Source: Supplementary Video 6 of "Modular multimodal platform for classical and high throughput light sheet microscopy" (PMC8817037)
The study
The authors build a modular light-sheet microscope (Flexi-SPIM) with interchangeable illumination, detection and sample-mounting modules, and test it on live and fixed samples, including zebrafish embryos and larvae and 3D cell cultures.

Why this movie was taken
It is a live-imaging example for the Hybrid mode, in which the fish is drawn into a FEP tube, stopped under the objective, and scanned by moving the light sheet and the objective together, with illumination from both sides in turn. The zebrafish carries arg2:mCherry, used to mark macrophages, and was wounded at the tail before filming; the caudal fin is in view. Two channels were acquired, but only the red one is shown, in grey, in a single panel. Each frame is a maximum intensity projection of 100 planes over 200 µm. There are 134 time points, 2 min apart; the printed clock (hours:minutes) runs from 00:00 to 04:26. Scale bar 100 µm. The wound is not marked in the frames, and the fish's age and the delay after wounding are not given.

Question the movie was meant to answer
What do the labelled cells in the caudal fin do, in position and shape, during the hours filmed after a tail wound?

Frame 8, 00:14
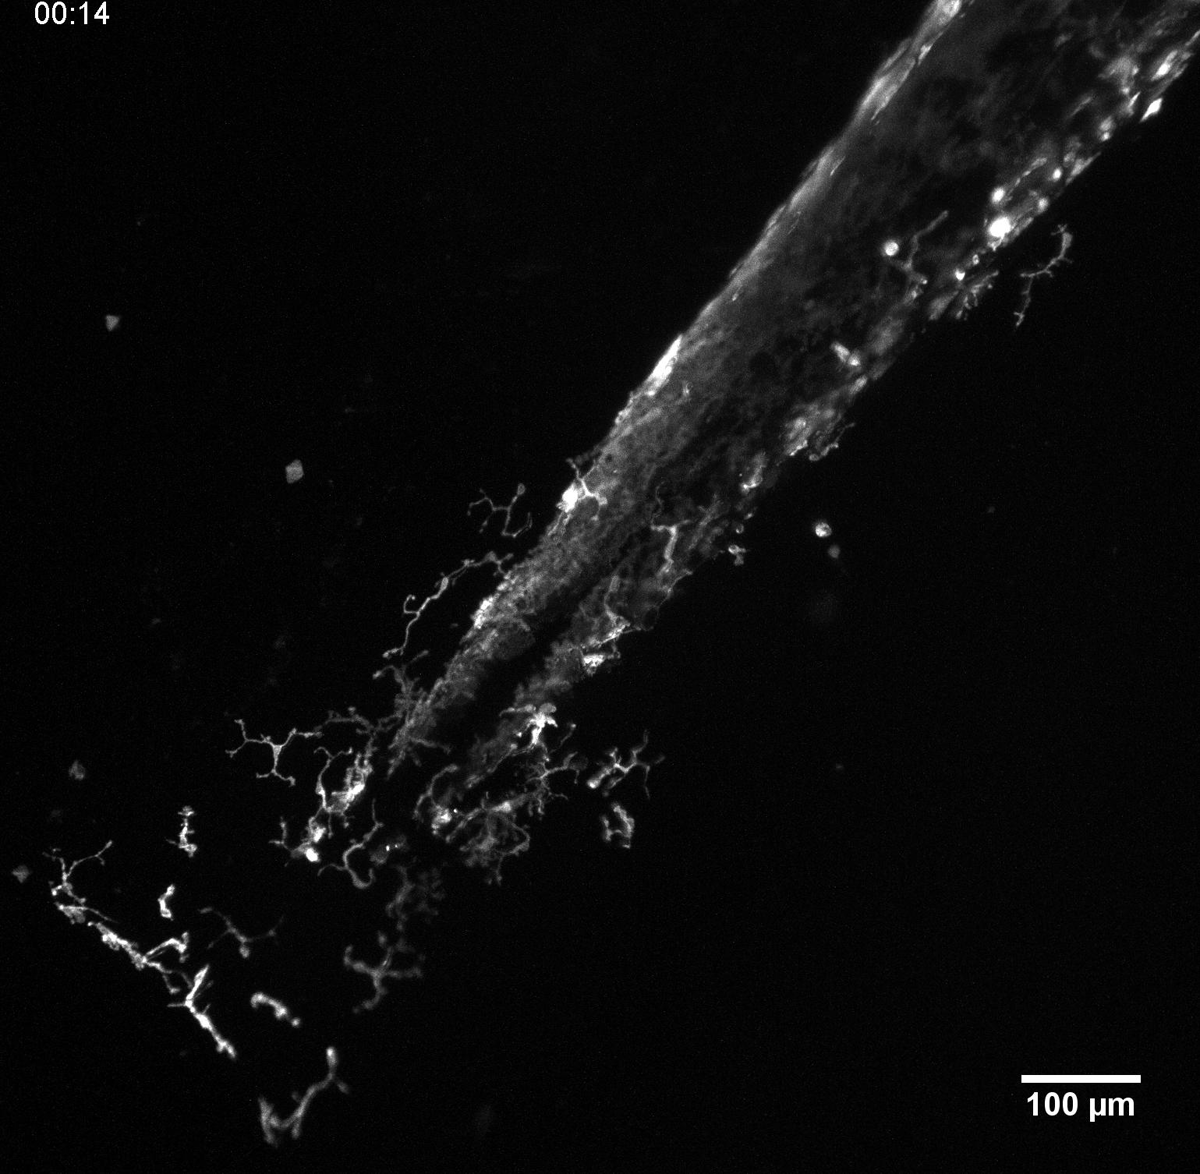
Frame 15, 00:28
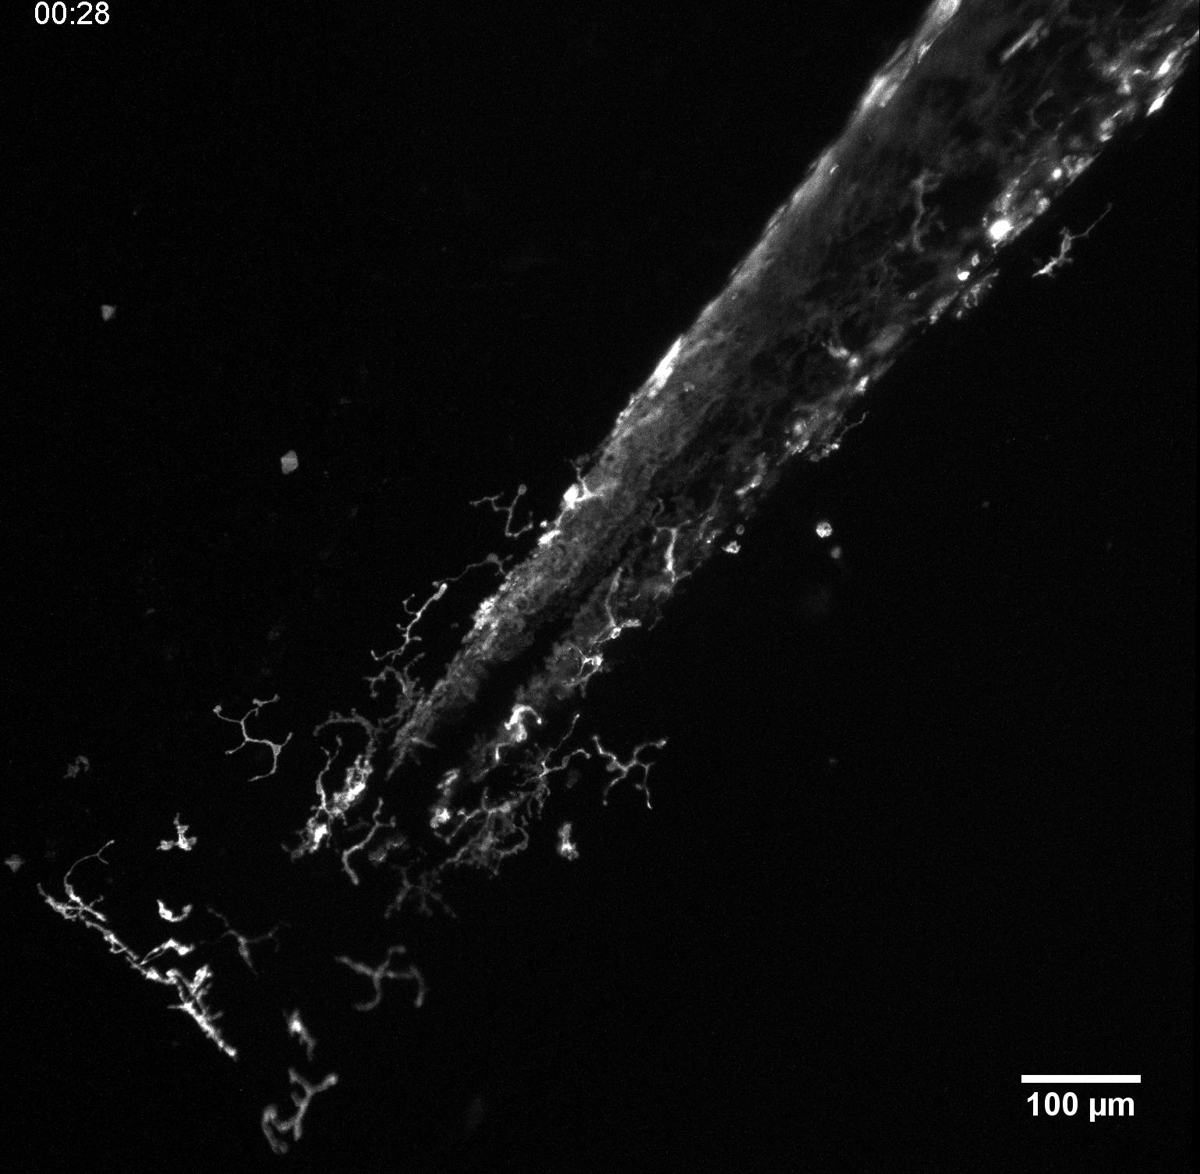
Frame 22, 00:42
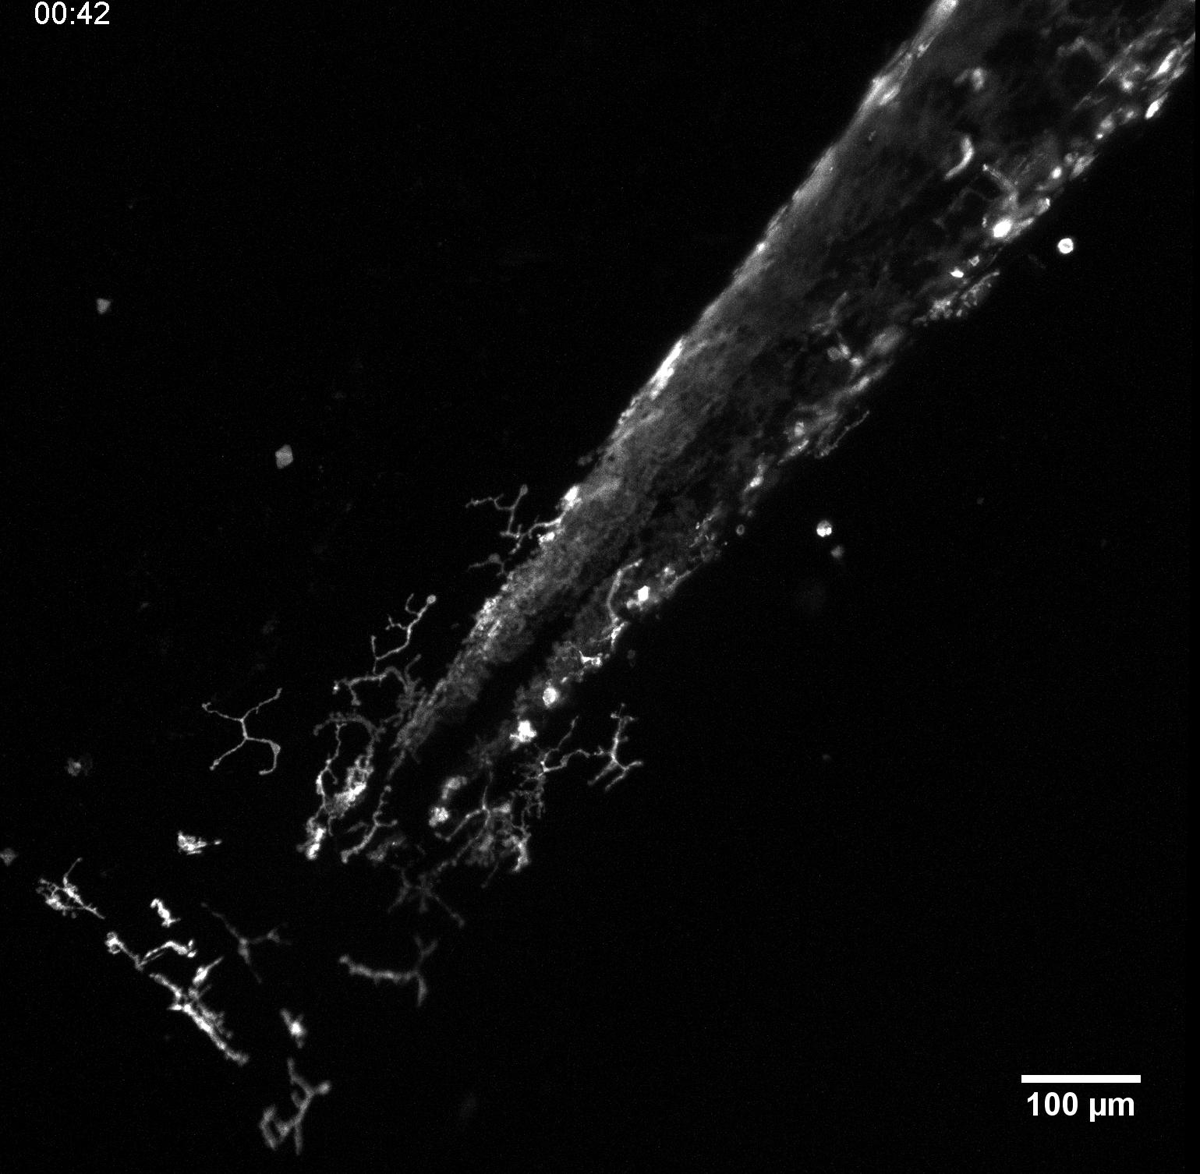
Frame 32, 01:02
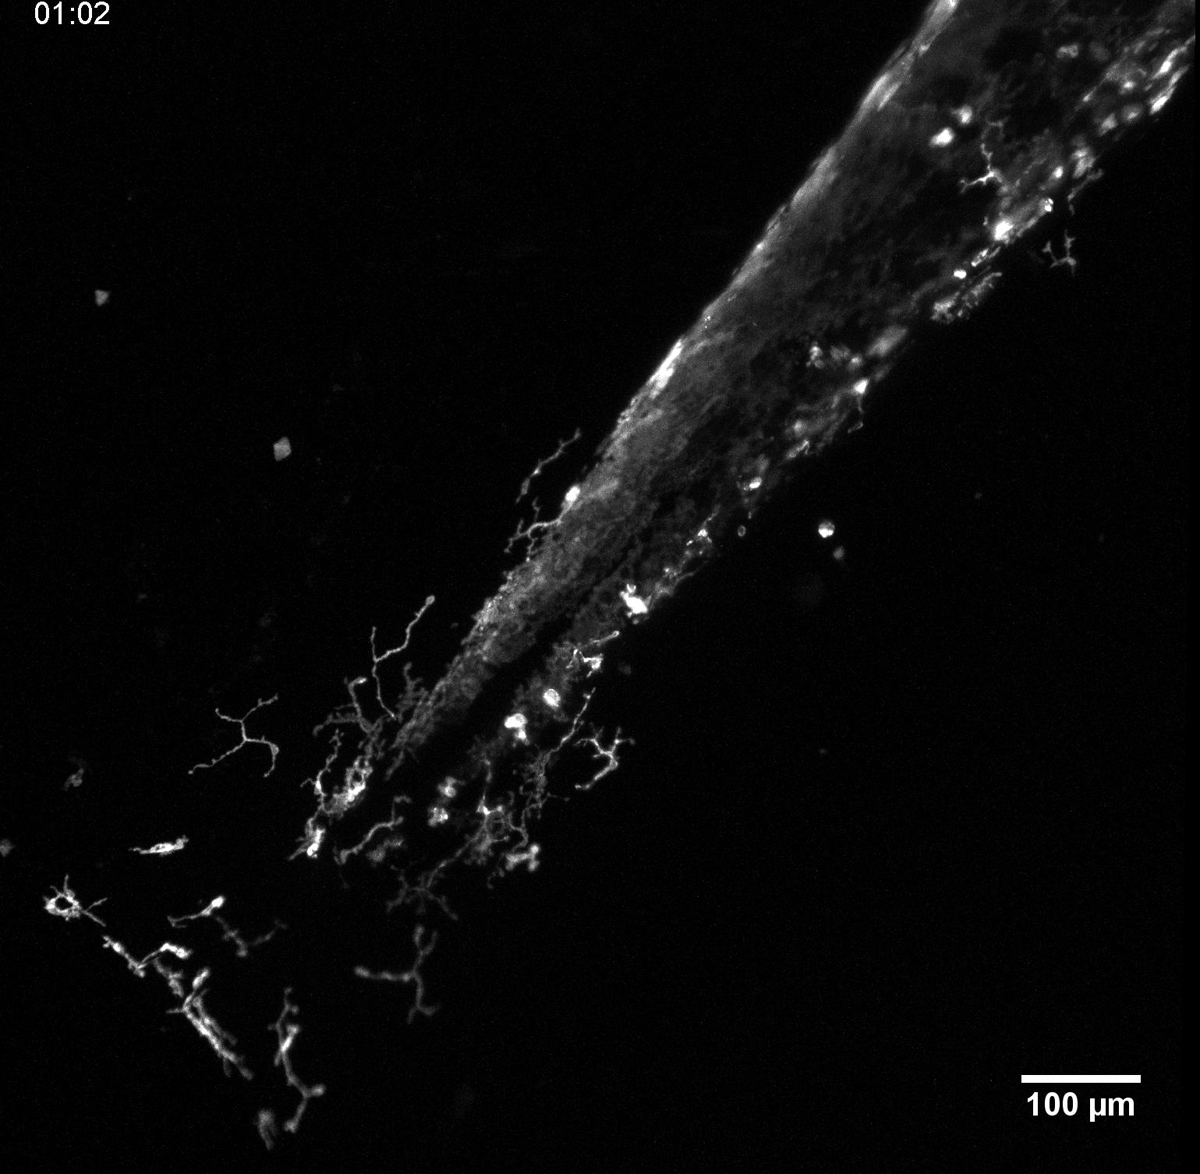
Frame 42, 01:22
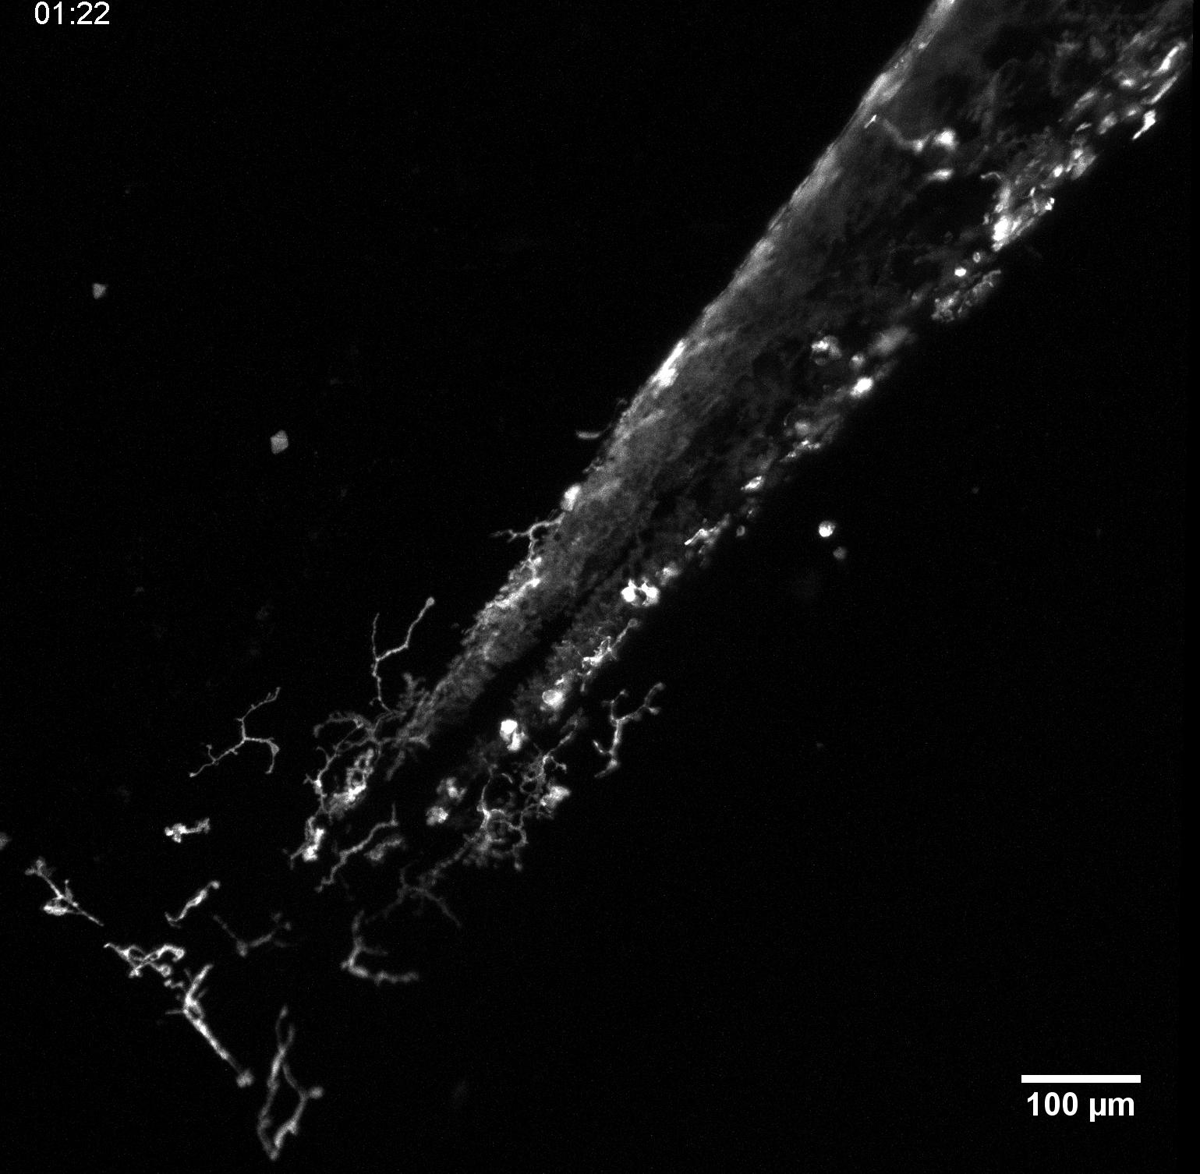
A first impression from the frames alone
A branched arg2-labelled cell divides far from the presumed wound, with unequal-looking daughters. Seen: a branched cell rounds up by 00:38, shows a dark bar at 00:40-00:42, lengthens at 00:44, and becomes two branched cells joined by a thin strand until about 01:00. The signal split roughly 40:60, and one daughter soon moved to the trunk edge while the other lay in the fin. Established: tissue macrophages can self-renew by division. Inference: a differentiated, arm-bearing labelled cell can multiply in place, and the daughters may differ in size or later behaviour. One event says nothing about whether the wound caused it.

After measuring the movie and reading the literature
One branched fin cell divides; daughters look equal
In one wounded zebrafish tail, one branched immune-type cell about 1 mm from the presumed wound pulled in its arms and divided, and its two roughly equal daughters regrew arms and both reached the edge of the trunk within about half an hour.

One arg2:mCherry cell, in one fish, divides in the fin beside the proximal trunk. What is missing comes first: there is no nuclear marker, z-stack or unwounded control, the dark-patch measurement was not repeated on round cells that did not divide, and no other movie could test it.

The cell is alone in the fin from the first frame, long-armed, and its body later shows one dark, nucleus-sized hole. Between 34 and 38 minutes it withdraws its arms and becomes a sphere of about 190 µm². At 40-42 minutes it holds a dark bar of about 6 by 2.6 µm. At 44 minutes it is longer and has two dark patches at opposite ends, about 9 µm apart. It then draws out into two armed cells, separate by 62 minutes. A bar replaced by two polar gaps is what chromatin excluding a cytoplasmic label should give; that reading is inference. Weak points are the clipped pixels, a shallow lower patch, a small off-centre patch at 38 minutes, and a gap between the cells at 56 minutes before a strand is seen again, so the strand may be touching arms.

Two overlapped cells coming apart is unlikely. Summed signal is 61-67 thousand units before, 53-57 thousand while partly clipped, and 59-61 thousand after. Four other rounded sites viewed show no such sequence, so rounding alone is not evidence.

The second half of the finding fails. The upper share runs from 0.36 to 0.59 with the cut at 52 minutes, 0.41-0.49 at 54 minutes and 0.50-0.54 at 56-60 minutes, then falls as that cell slips under the trunk. No stable inequality is seen, though a modest one cannot be excluded. Both daughters reach the trunk edge, about 12 minutes apart, and are then lost. The distance to the presumed margin is nearer 1 mm.

The paper uses the movie only as an imaging example; text, legend and Fig. 5K, which crops this region away, do not mention division. Live division of zebrafish macrophages is published: about 11% of mpeg1-positive cells divided in 16 hours at 56-72 hpf, without a wound (PMC7237208). If 40-60 cells were in view (my rough guess; age unknown), one or two divisions in 4.4 hours would be expected. The arg2 reporter does not fix identity: it also marks ionocytes and neutrophils (PMC10163355).

Verdict: very probably a real mitosis of a known kind; drop the unequal-daughters claim.

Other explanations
1. Two overlapping cells that separate (~4%). For: projection; gap in frame 29. Against: isolated in the fin for over 30 min, one hole in frames 16-19, no added signal, one compact sphere.
2. Rounding without division plus arrival of another cell (~3%). For: other cells round without an evident division: (677,587), frames 119-125, and the ring-shaped cell near (553,693), frames 25-43. Against: both daughters emerge from one sphere, with nothing else nearby in the fin.
3. Asymmetric division in size or fate (~10%). For: some cuts in frames 27-28 give 0.36-0.43. Against: the ratio crosses 0.5 with cut and frame; both daughters go to the trunk edge. Later fate unseen.
4. Wound-induced division: cannot be tested here. Against: ~1 mm away, and embryonic macrophages divide without a wound.
5. Non-macrophage arg2 cell (~20%). For: arg2:GFP also labels ionocytes and neutrophils. Against: cuboidal ionocytes do not crawl with long arms; mature neutrophils do not normally divide (established knowledge).

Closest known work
NEAREST: PMC7237208 (opened): time-lapse of dividing mpeg1:GFP macrophages in unwounded zebrafish; ~11% divided in 16 h at 56-72 hpf. Same: live division of zebrafish macrophages. Differs: reporter, no wound; the passages read do not describe daughters' arms or signal share. Left as new: only that this single cell carries an arg2 reporter and long arms.
PMC10163355 (opened): arg2:GFP in ionocytes, neutrophils and a macrophage subset after tailfin transection; no dividing arg2 cell in the passages read.
PMC12675291 (opened): local division of skin macrophages in mouse, intravital; other species and time scale.
PMC6017808 (opened): origin of zebrafish Langerhans cells; cites proliferation of LC precursors; no such time-lapse in the passages read.
PMC12861901, PMC7604347, PMC4073275 (opened): injury macrophages; no matching division in the passages read.
PMC6122981 (abstract only): rounding before division.

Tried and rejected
Unequal split: not reproducible across cuts and frames after glow correction; an earlier mask giving about 0.7 for the upper cell included trunk signal and was discarded, and a first mask clipped the upper cell. Different fates: rejected by following both to the trunk edge. Further divisions: the compact-object detector found this cell (frames 19-22) as positive control; of its many tracks only four other sites, (677,587), (304,873), (553,693), (945,136), were viewed, and none showed plate, poles and two daughters. The rest were not viewed and the trunk is too crowded, so no rate is claimed. Video 5 too slow. Splice or drift at frame 22: only an offset change.

